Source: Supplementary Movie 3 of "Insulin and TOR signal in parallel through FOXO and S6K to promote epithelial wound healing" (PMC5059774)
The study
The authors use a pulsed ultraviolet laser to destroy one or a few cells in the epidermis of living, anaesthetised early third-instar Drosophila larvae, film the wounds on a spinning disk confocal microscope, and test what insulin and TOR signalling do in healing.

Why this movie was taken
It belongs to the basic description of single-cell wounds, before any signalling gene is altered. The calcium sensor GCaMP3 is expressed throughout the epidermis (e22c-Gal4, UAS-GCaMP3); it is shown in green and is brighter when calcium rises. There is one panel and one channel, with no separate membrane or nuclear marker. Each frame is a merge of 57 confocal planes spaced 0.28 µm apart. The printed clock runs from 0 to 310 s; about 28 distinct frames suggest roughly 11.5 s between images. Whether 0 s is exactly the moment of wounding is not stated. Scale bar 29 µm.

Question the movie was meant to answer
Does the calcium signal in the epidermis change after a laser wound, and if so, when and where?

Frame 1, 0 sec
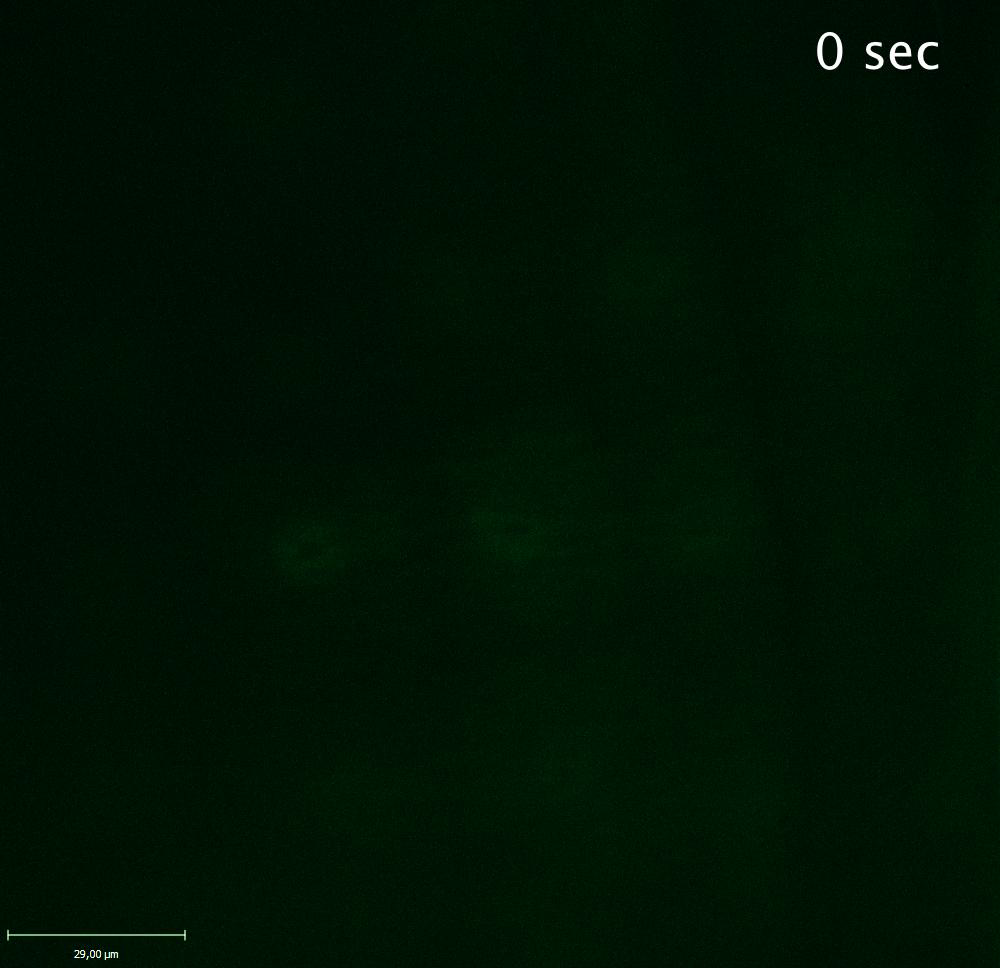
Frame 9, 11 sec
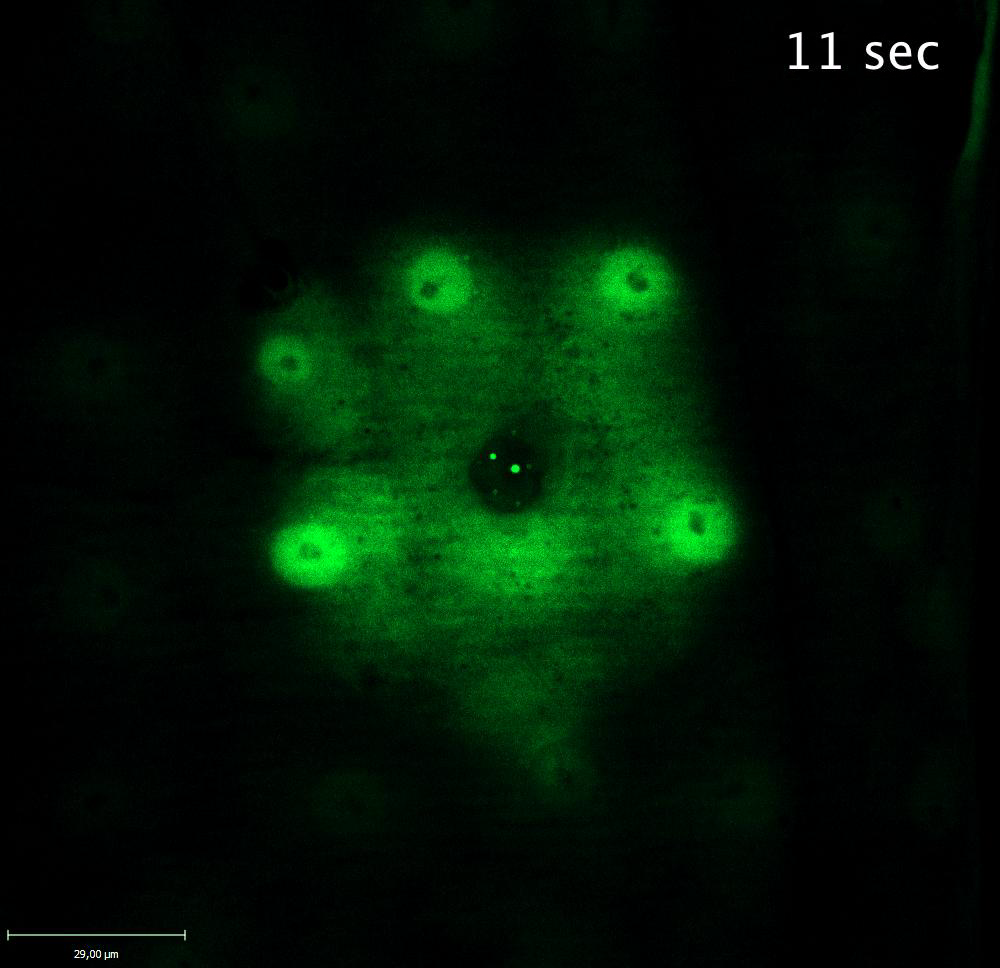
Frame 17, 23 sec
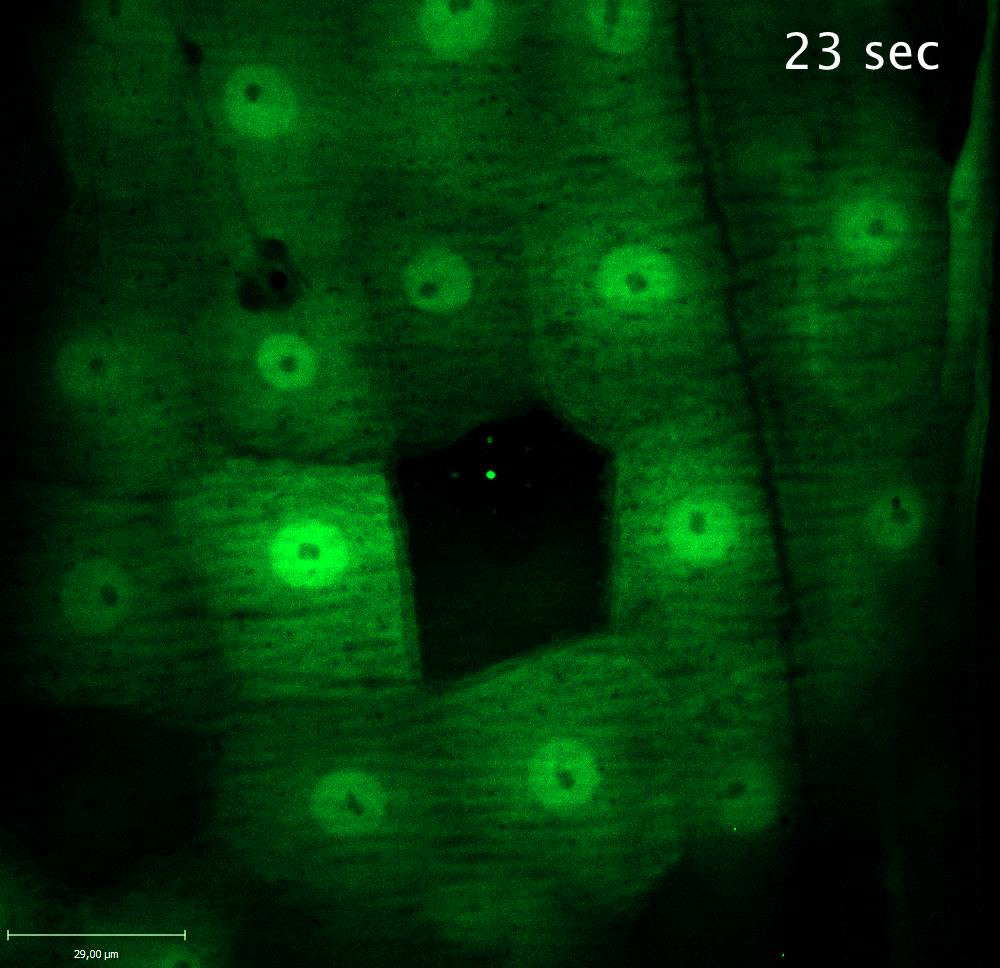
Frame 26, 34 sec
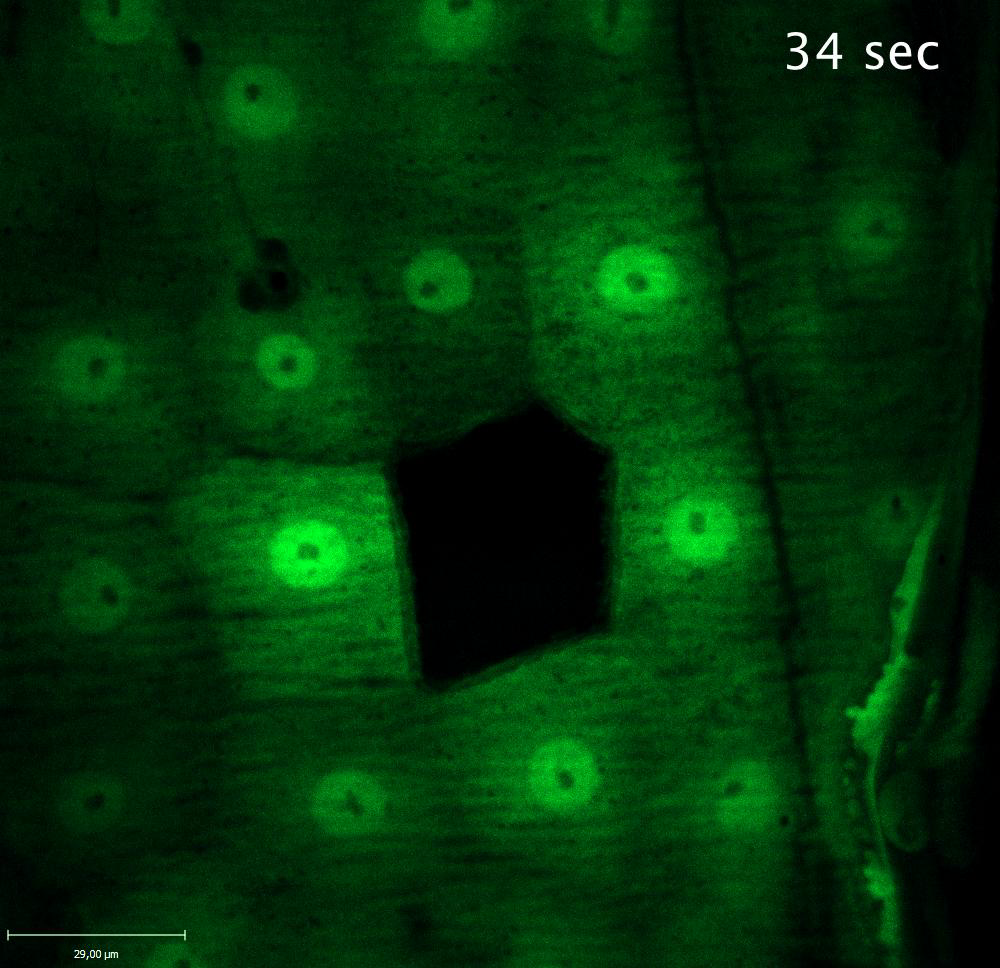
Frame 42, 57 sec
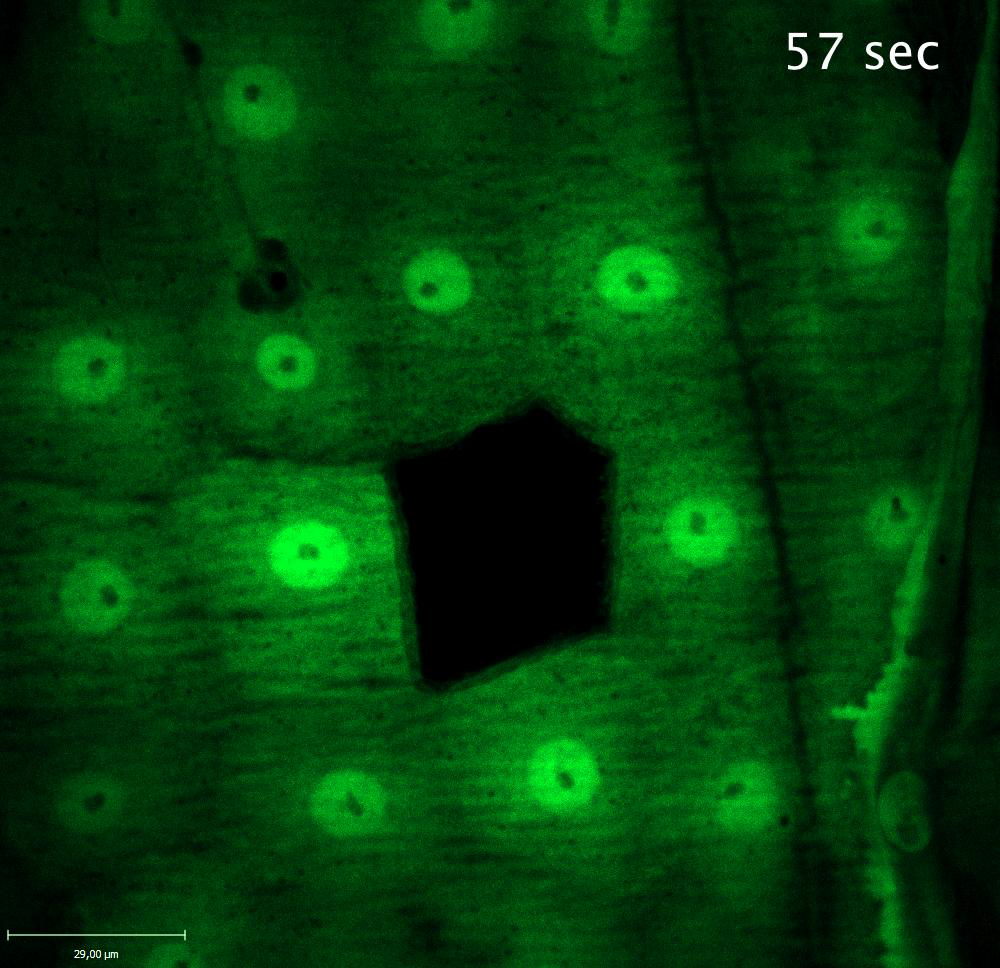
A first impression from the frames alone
The wave bypasses one cell: tissue beyond it lights first. Seen: at 23 s this cell is dark while a patch farther from the wound is already lit. The cell responds only weakly at 34 s, falls back at 46 s, and stays the dimmest nucleus to the end. Inference: the signal reached the patch around or past this cell, so distance alone does not set timing. The cell could be poorly coupled by gap junctions, low in receptor or ER store, or recovering from a spontaneous earlier event. Lower sensor level would explain its dimness, but would not readily explain the later dip and recovery.

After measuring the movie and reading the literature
Wound calcium wave lights one skin cell late
In one fly larva, after one skin cell was killed by laser, one of 17 measured nuclei was still dark 23 s into the movie although tissue just beyond it was already lit; its later dip and recovery were shared by three of the eight other distant nuclei.

This is one cell beside one wound, and the tests that would give a cause (more wounds, faster imaging, a membrane or ratiometric marker, junction or receptor knockdown) cannot be run here.

What is seen: when one epidermal cell of the larva is destroyed, its neighbours light first and by 23 s most of the field glows. Of 17 measured nuclei one, the target, is still below 0.3 of its later level, while all four farther nuclei are above 0.4. Tissue just beyond it stands at 0.44-0.90. The edges of the dark area are steps a few micrometres wide along apparent cell outlines, the sheet does not move, and equally dim tissue is usually well lit by then. The order is real at this movie's resolution. The target then reaches 0.53, falls to 0.17 and recovers to 0.78 and 0.99.

Several measurements go against making this cell special. The same fall and recovery occurs in three of the eight other distant nuclei, although five of the nine distant nuclei do not fall that far. A bottom-right region is equally late. The bottom band that would link the wound-side front to the patch is itself only 0.21-0.33 at 23 s, so the patch was not plainly reached by a lit path around the cell. The signal declines from the corner inward, which also fits a second focus or entry from outside the frame.

The later rise is orderly. Seven of nine distant nuclei climb by at least 30% between 46 and 57 s, and level at 57 s follows distance closely (rho -0.92 over 17 nuclei). Display gain cannot do this. The best account is uneven first arrival at the edge of a normal wound wave, then a second outward rise. That cells differ in coupling, receptors or stores is untested. Sampling of planes at different times could shift the order but hardly makes border steps or the dip.

The source paper reports a calcium pulse spreading from the wound. Figure 1f shows the dark area at 23 s without comment and omits 46 and 57 s; no match for calcium was found in the supplement or review file. The nearest paper opened, on embryos, describes consecutive cell-by-cell activation, a distance threshold and single oscillations; others describe a peripheral fall, a second response and unequal responders. What is left as new is one late cell with lit tissue beyond it in larval skin: a modest new case of known variability.

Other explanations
1) Secondary or independent focus, or a wave entering from lower left. For: at 23 s the ratio falls from corner inward, 0.90 (74 um), 0.52 (64), 0.44 (56), 0.21 (51), the reverse of a wave coming only from the wound. Against: dark at 11 s, lit in the same interval as other tissue at that distance; at the top of the field outer tissue is also brighter than tissue behind it, as a crest ahead of a decaying tail would be. About 22%.
2) Acquisition skew: 57 planes may be spread over up to about 11 s, so tissue at different depth is sampled at different times. Untestable on merged frames. Against: steps at shared borders, no movement, and the 46 s dip needs a real fall. About 10% as cause of the order.
3) Low sensor level, vignetting or black clipping. For: low plateau; at 23 s 13% of pixels at the target's far left are clipped to zero; the 10th-percentile ratio of dim tiles is also low, 0.03-0.08, in part because these tiles include the late regions. Against: equally dim tiles have median 0.76-0.86 at 23 s and the dim corner is at 0.90. Explains final dimness; about 5% for timing.
4) Recovery from an earlier spontaneous event: untestable, one pre-wound frame. About 3%.
5) Display gain: from 46 to 57 s the right wound neighbour goes 186 to 194 while the upper-right nucleus goes 39 to 126; rejected.

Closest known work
Nearest opened: PMC3629559, Razzell 2013 (passages): same driver and sensor, embryo epidermis; cell-by-cell gap-junction-dependent wave, response falling by row to a threshold, distal-to-proximal resolution, about 40% of cells in the zone oscillating (about 30% once). Same: uneven distal behaviour and single repeats. Left as new: larval epidermis, and one outer cell late while tissue beyond is lit, where Razzell describes consecutive activation; n=1.
PMC9076686, Lehne 2022 (passages): single-cell wounds in large larval epidermal cells of the pupa; circular wave 2.2 um/s, spread within 20 s, periphery-to-margin fall within a minute. No bypass or re-rise in passages read.
PMC8476025 (passages): pupal notum; first expansion through gap junctions in about 15 s, independent second response later. Resembles the second rise here; its primary papers were not available.
PMC4387530 (passages): urothelial monolayers; slow or absent responders 21% to ATP; non-responding, slow and double-peak classes also after scratch. Cultured human cells.
PMC12068870 (passages): dissociated larval epidermal cells, 51% stretch-sensitive, varied thresholds. No wound wave.
PMC4980486 (passages): slow wing-disc waves; nothing on skipped cells found.

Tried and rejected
Drift; irregular or spliced exposures; gain change as cause of the dip; dimness as cause of the low ratio; corner ROI on the scale bar, remeasured; a path around the target through well-lit tissue in frame. My earlier wording that many distant cells dip was too wide: the count is 4 of 9. Searches for the pupal-notum primary papers did not find them.

